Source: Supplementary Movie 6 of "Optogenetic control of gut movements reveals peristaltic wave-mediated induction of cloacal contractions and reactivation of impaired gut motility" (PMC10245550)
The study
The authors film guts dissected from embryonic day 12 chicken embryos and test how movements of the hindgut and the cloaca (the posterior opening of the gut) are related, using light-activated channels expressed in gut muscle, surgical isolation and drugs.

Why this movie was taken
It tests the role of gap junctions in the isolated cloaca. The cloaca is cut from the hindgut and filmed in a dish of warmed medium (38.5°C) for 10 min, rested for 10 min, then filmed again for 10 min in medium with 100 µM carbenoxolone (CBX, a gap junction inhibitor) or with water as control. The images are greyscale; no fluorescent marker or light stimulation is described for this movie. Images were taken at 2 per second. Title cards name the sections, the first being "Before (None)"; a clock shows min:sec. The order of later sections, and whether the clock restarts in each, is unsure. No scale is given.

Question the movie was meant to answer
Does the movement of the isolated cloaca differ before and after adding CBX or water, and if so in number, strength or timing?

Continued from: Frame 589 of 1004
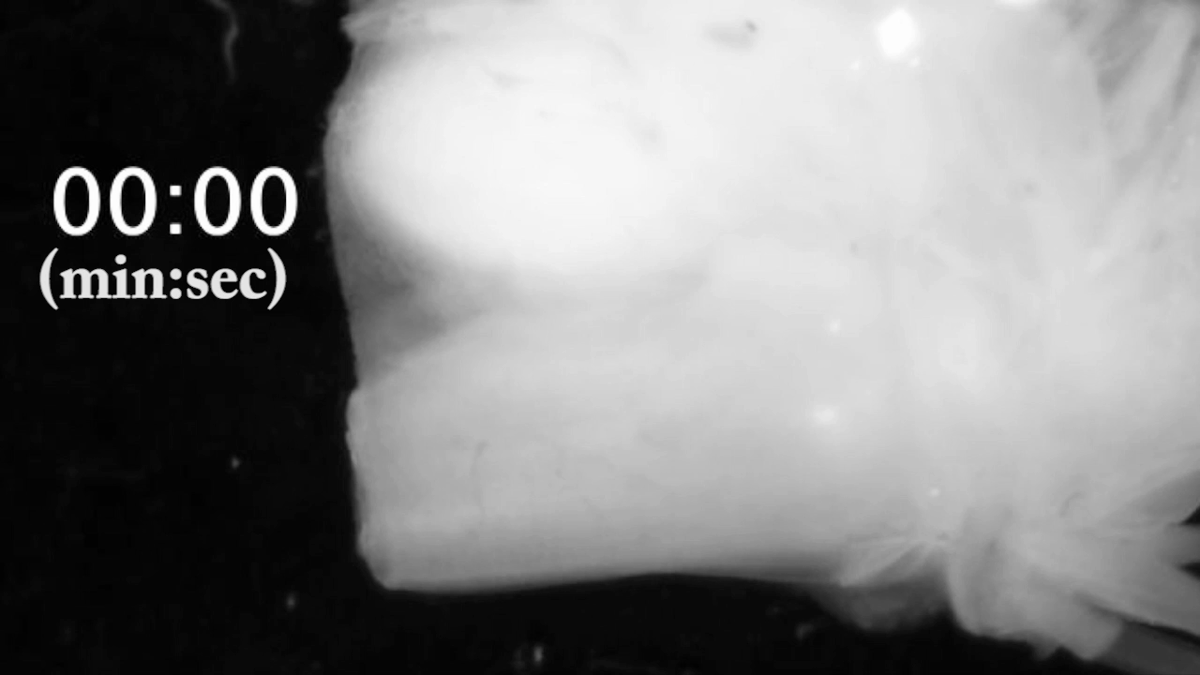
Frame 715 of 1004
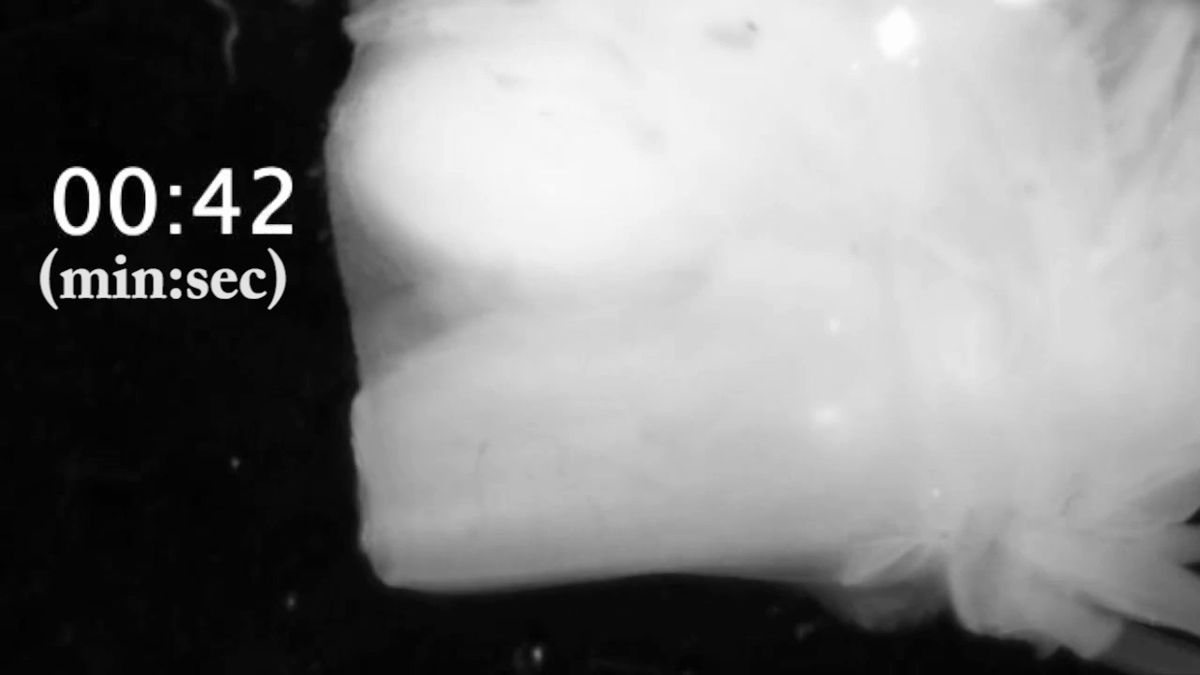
The second cloaca contracts rhythmically before any treatment, weakly but steadily. Its lobe draws the cut end in at about 8, 24 to 25 and 40 to 41 s, each time by only about 1% of the lobe's length, and recoils over the next 5 to 10 s. The cycles come close to 16 s apart. Debris stays put, the rounded body and feather germs do not join in, and the thin zone's edge moves slightly the other way, so this is local deformation of the lobe and not rocking of the explant.

Within each cycle the cut edge next to the thin zone shortens first, and the far corner follows about 2 s later. A signal probably spreads across the wall from cell to cell, which open gap junctions could carry, though nerves or pulling by muscle that is already shortening could give the same delay.

So regular a rhythm without the hindgut points to a pacemaker inside the explant, perhaps interstitial cells of Cajal or excitable muscle. It is much faster than the strong contractions of cloacas still joined to the hindgut, about 5 in 10 min in other work (PMC8874353), so it is probably a separate, weak activity. Below it, the whole explant creeps inward very slightly, most likely by settling.

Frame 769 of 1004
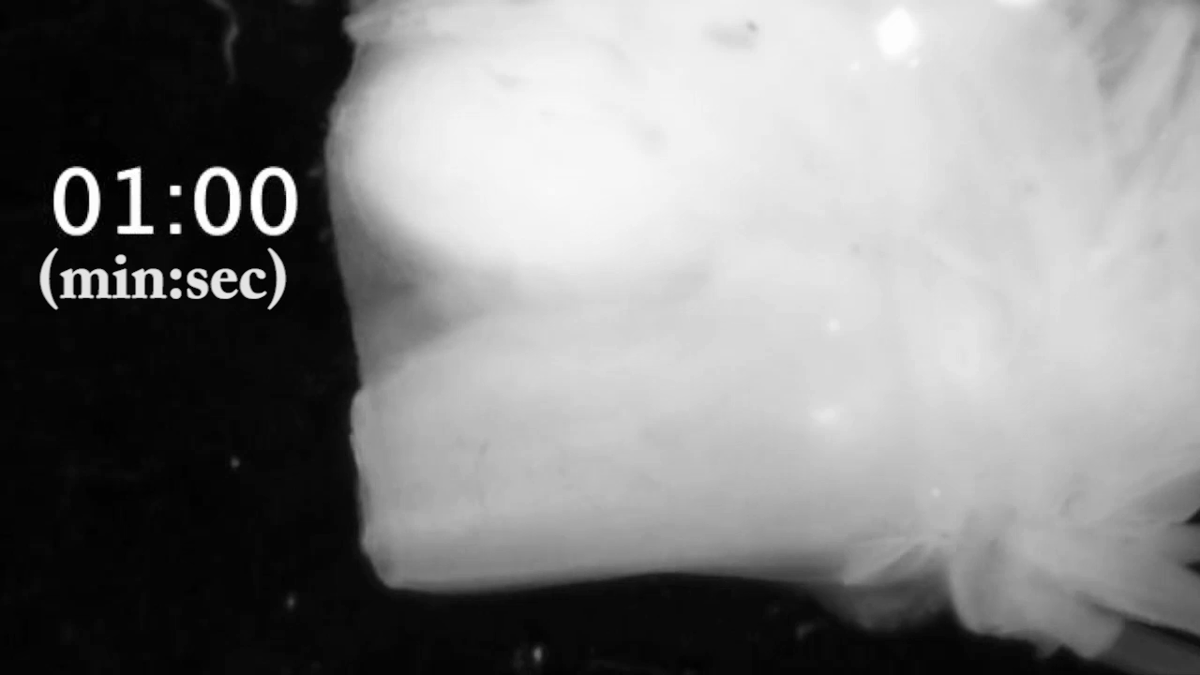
The second cloaca keeps its rhythm to the end of the untreated minute. From 42 s the lobe relaxes out of its third shortening, resting again by about 48 s; the fourth begins near 53 s, is furthest in at 57 s next to the thin zone and about 2 s later at the far corner, and is still recoiling at one minute. The rounded body and feather germs again stay put.

Four cycles at intervals of about 16 to 17 s, with the same place leading each time, make chance disturbance unlikely. One site near the thin zone probably acts as pacemaker and recruits the rest of the cut end. The fourth shortening builds more slowly than the first, which could mean fewer cells firing together or a tiring tissue.

This cloaca therefore has a clear baseline for CBX to act on, though every shortening is only about 1% of the lobe's length. If gap junctions carry the spread across the wall, CBX should abolish the 2 s sequence or break the movement into unsynchronised parts; if pacing or coupling works in another way, the rhythm could persist. Strong contractions of the kind seen with the hindgut attached are absent here.

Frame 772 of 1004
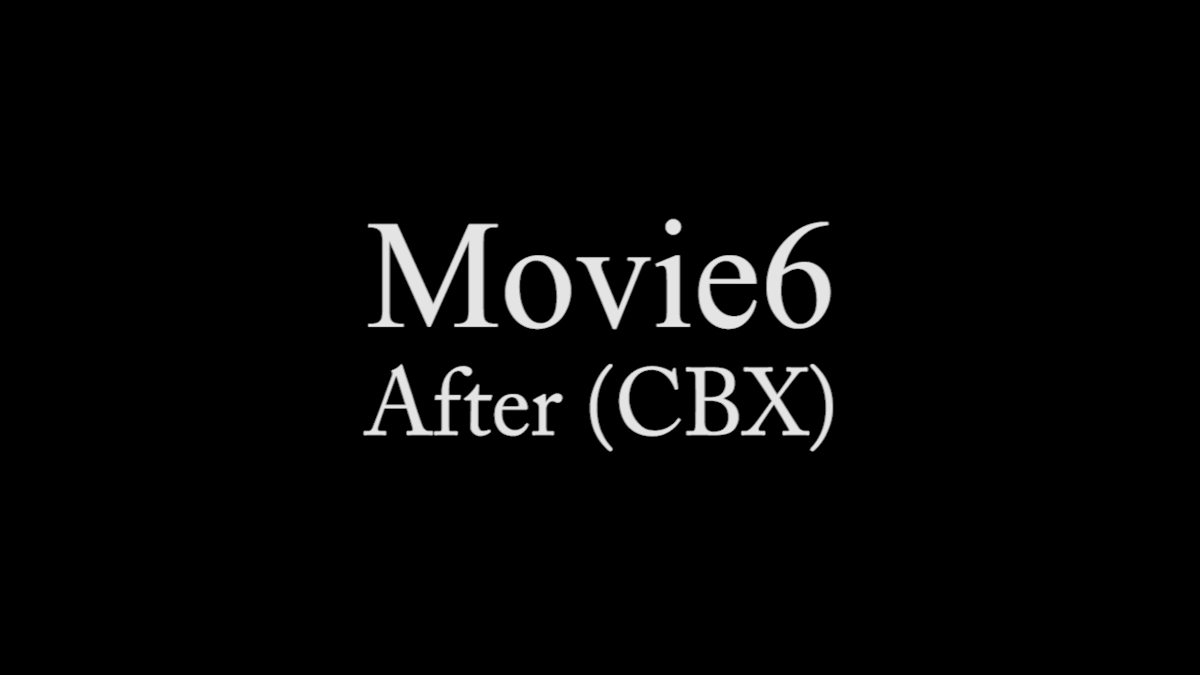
The cloaca is out of view, so this interval shows no muscle activity; the card "After (CBX)" starts the drug section. This confirms the expected order and makes it very likely that the rhythmic baseline just seen belongs to the explant now in CBX.

CBX, a derivative of a liquorice compound, closes connexin channels in many tissues and also blocks pannexin channels, which release ATP. If the weak rhythm relies on coupling, current from a firing cell should no longer spread to its neighbours, and the shortening might vanish, or lose its sweep along the cut edge. If coupling instead lets quiet tissue drain current from the pacemaker and hold it in check, blocking it could release stronger contractions. In organoids made from embryonic chick hindgut muscle, CBX at this same dose left the rhythm of contraction unchanged (PMC12373395), so persistence would not be surprising.

Because the baseline gave four small, regular shortenings in a minute, number, size and spacing can all be compared, provided CBX has penetrated the explant.

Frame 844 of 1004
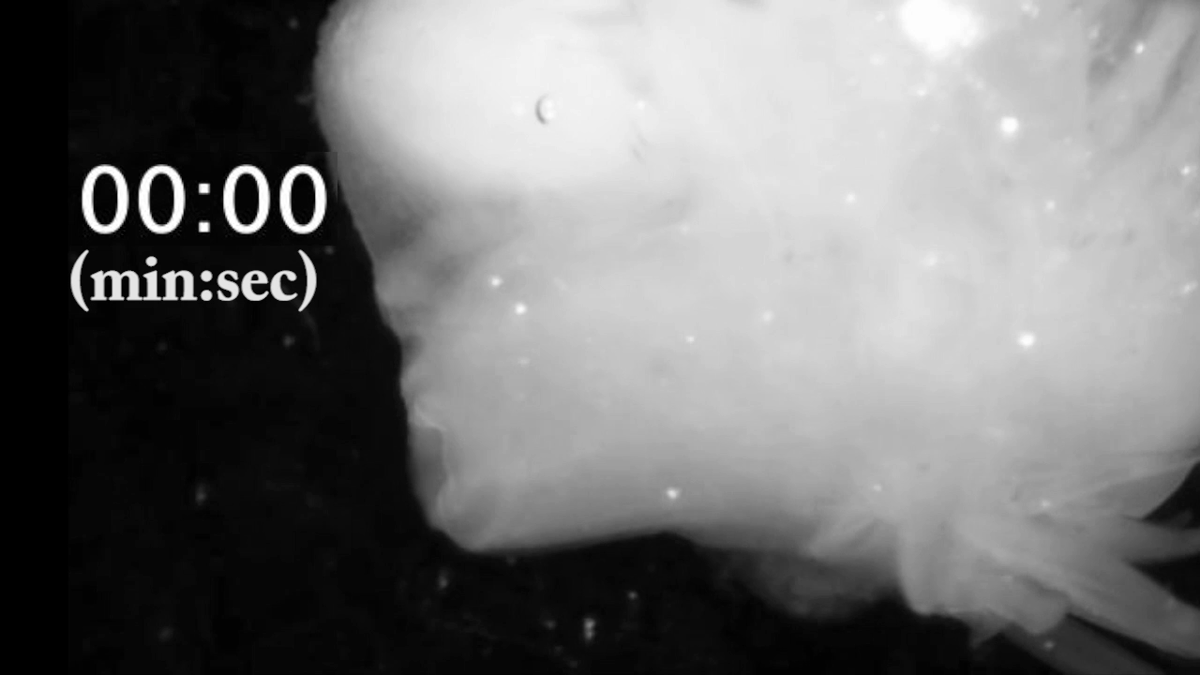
The second cloaca is back in view at the start of its CBX section, and one time point gives its posture but not whether its muscle is contracting. The dense rounded body near the cut edge, the thinner, darker zone beneath it, the broad lobe below and the feather germs at the far end match the untreated explant, so this is a before-and-after pair in one cloaca.

The posture has changed. The lobe's cut end lies further in relative to the rounded body than it did in the baseline, and a translucent pocket, probably the cut opening of the chamber, now shows at that edge. The clock has restarted, so the rest and the drug's addition went unseen; the muscle may already be partly shortened, or the explant may have been turned a little when CBX was added. The wall keeps continuous edges with no sign of gross breakdown, though that says nothing about how excitable the muscle is.

CBX must diffuse through this thick wall, so surface cells may have lost coupling while deep muscle is still partly connected. If the cut end creeps outward from here, that would suggest the lobe is recoiling from an earlier contraction.

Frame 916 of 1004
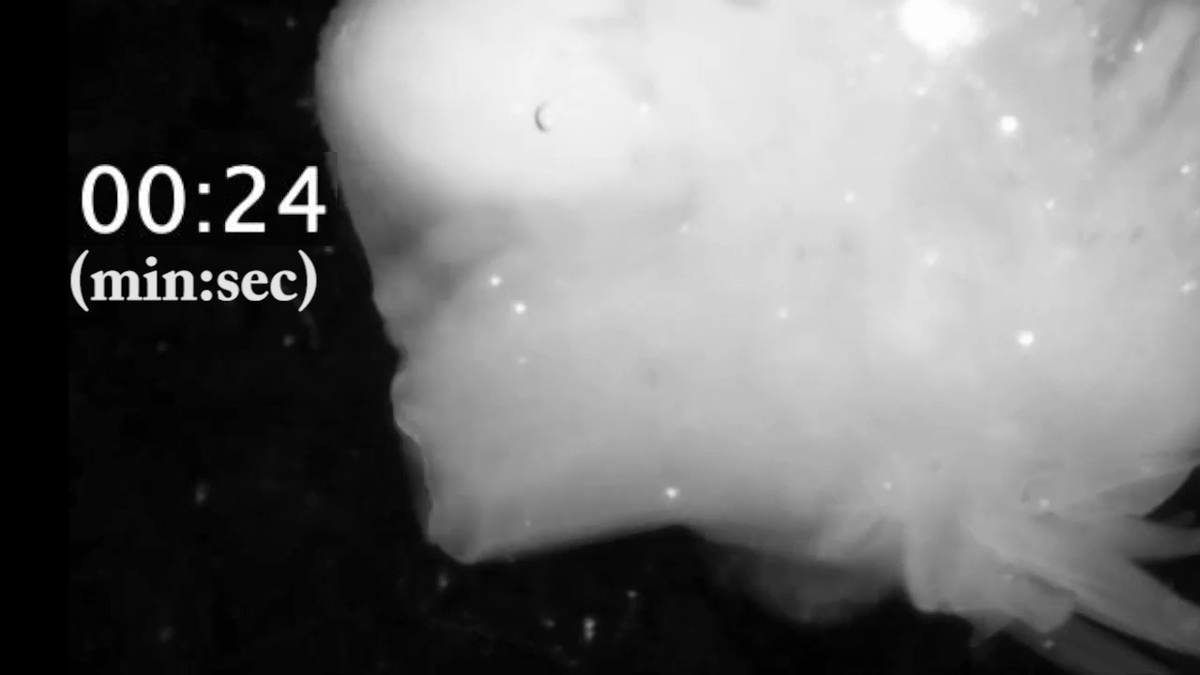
The cloacal muscle in CBX first lengthens slowly and then starts an abrupt contraction at about 23 s. From 0 to 22 s the lobe's cut end slides steadily outward by about 5% of the lobe's length, fast at first and then slower, and the translucent pocket opens with it. The rounded body's outer edge and debris stay put. That decelerating course looks like recoil from a contraction before the clip began; a light-driven isolated cloaca in this study also draws in within seconds and creeps back over tens of seconds. Settling after handling could add to it.

At 23 to 24 s the movement reverses. The pocket collapses to a narrow strip, the edge and its corner pull inward, and the corner also shifts away from the rounded body. Within about 1.5 s the edge has moved in about 2% of the lobe's length in places, already more than any shortening in this cloaca's baseline, and the steepest part is still to come.

Calcium is probably rising in many muscle cells at once. CBX has not abolished contraction, and isolation has not silenced the muscle. Nerves, stretch or each cell's own excitability could drive it; incomplete drug entry or residual coupling could also explain it.

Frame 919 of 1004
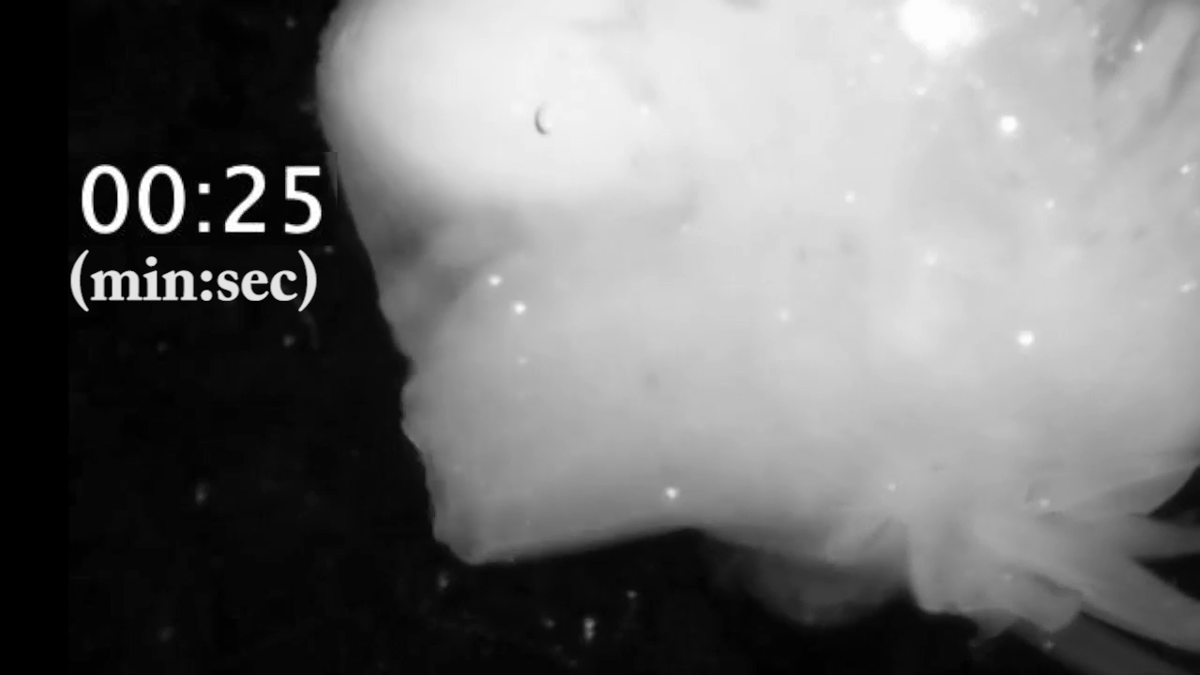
The presumed contraction is still developing about a second later in CBX. The last of the translucent pocket at the cut edge is now almost closed, and the notch and bump above it are drawn inward and down toward the closing pocket, which fits continued shortening of muscle in the wall around it. The mark on the rounded body creeps a little further toward the thin zone, while debris stays put.

The lower tissue and the bases of the feather germs also shift slightly, in the same direction as the cut edge, so some of this is probably passive dragging of the whole lower part. The outer edge of the rounded body barely moves, however, so the tissue is deforming and a simple rigid tilt becomes less likely.

Calcium is probably still high in the active muscle, as the pocket has not begun to reopen. Such joint movement argues against complete loss of coordination in CBX, but nerves or residual coupling could provide it. Recoil is still the missing test.

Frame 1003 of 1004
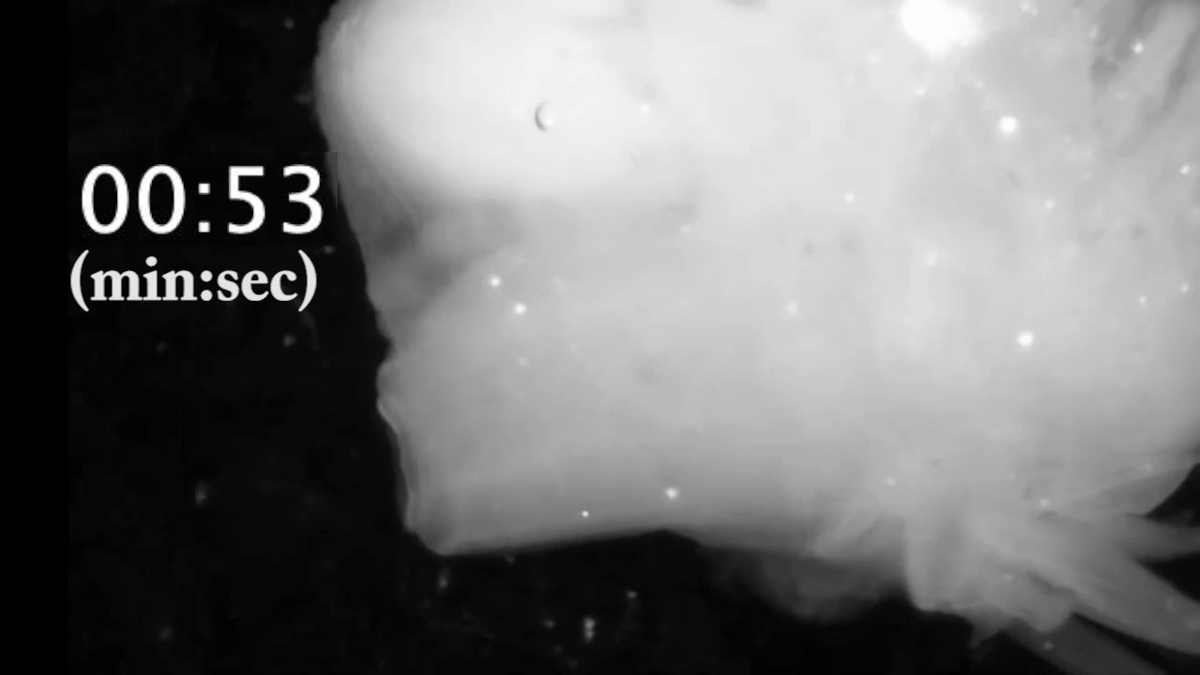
The cloacal muscle in CBX completes its strong contraction, relaxes, and contracts again more weakly. The cut end is furthest in at 26 to 27 s, about 7 to 9% of the lobe's length from where it started and seven to nine times a baseline shortening. It then recoils, and by 34 s the pocket has reopened as a thin rim. At 39 s the edge draws in again, peaking near 41 s at between a fifth and three-fifths of the first, depending on place, and relaxes by about 48 s. A third, slight drawing-in near 51 s involves only the part beside the thin zone and is about as small as in the baseline. Debris stays put throughout.

Rapid shortening with slower recoil, repeated, fits muscle and rules out a single tilt. Calcium was probably cleared between rounds, and each round recruited less muscle. The intervals of 14 to 15 and about 10 s are close to the baseline's 16 s, so the same pacemaker may still be running.

The baseline's 2 s sweep along the cut edge is gone: in the first contraction the far side leads by less than a second, and in the second all parts start together. Isolated muscle can therefore contract strongly in CBX, which argues against a strict need for gap junctions, though residual coupling or nerves could coordinate it.

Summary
The embryonic cloaca is a muscular chamber, here cut from the hindgut, so any contraction must start within the explant. Calcium entering or released in muscle cells drives actomyosin shortening; gap junctions can spread excitation between cells, and local nerves may also trigger it.

The first cloaca stayed still through its one-minute untreated excerpt. In water, the cut end of its lobe drew in weakly three times, at about 8, 13 and 23 to 24 s, by at most 2 to 3% of the lobe's length, then recoiled and rested from about 40 s. The second cloaca already had a weak, regular rhythm before treatment: its cut end shortened by about 1% at 8, 24 to 25, 40 to 41 and 57 s, each time sweeping along the edge in about 2 s. In CBX, the same end first slid outward for 22 s, probably recoiling from an unseen contraction, then contracted strongly from 23 s to a peak at 26 to 27 s, relaxed, contracted again at 41 s, and gave a slight third shortening at 51 s.

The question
In these excerpts movement differs before and after, mainly in strength. In the CBX cloaca, four small shortenings about 16 s apart (frames 589 to 769) gave way to one that was seven to nine times larger, a second about half that size, and one small one (frames 844 to 1003), 14 to 15 and about 10 s apart. Number and spacing changed little; size rose sharply, and the sweep along the edge was lost. The water cloaca went from none (frames 76 to 256) to three small shortenings in a cluster (frames 331 to 511), so handling or time may raise activity too, but not to the size seen in CBX.

CBX therefore did not abolish contraction, and strong contraction appeared with it. I cannot conclude that CBX causes this in general: there is one cloaca per condition, each section shows about a minute of a 10 min recording, and CBX entry and gap junction block were not measured.

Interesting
First, strong contraction returned in CBX. In earlier work, cutting off the hindgut abolished the cloaca's strong contractions (PMC8874353). Gap junctions may let quiet tissue drain current from the pacemaker and so restrain an isolated cloaca; in the chick caecum too, a latent rhythm is normally suppressed and appears when the tissue is cut into pieces (PMC11903454). CBX acting on nerves or other channels is an equal rival. My confidence is low to moderate. Full recordings with a second gap junction blocker, and CBX with tetrodotoxin to remove nerve firing, would test it.

Second, the untreated rhythm swept from the thin-zone side to the far corner in about 2 s in all four cycles, whereas in CBX the whole edge moved within about a second, with the far side slightly ahead at first. I am fairly sure of the timing, but not of its cause: gap junctions may carry the sweep, or a stronger contraction may simply pull everything at once. Calcium imaging in the muscle would separate these.

Third, the weak rhythm of about 16 s is much faster than the strong contractions of attached cloacas, about 5 in 10 min (PMC8874353), so two activities may coexist: a local pacemaker and a stronger, gated contraction. The attached skin and feather germs mean striated vent muscle could supply the strong one, and it would not need gap junctions. Staining for smooth and striated muscle, and blocking acetylcholine receptors on striated muscle, would test this.

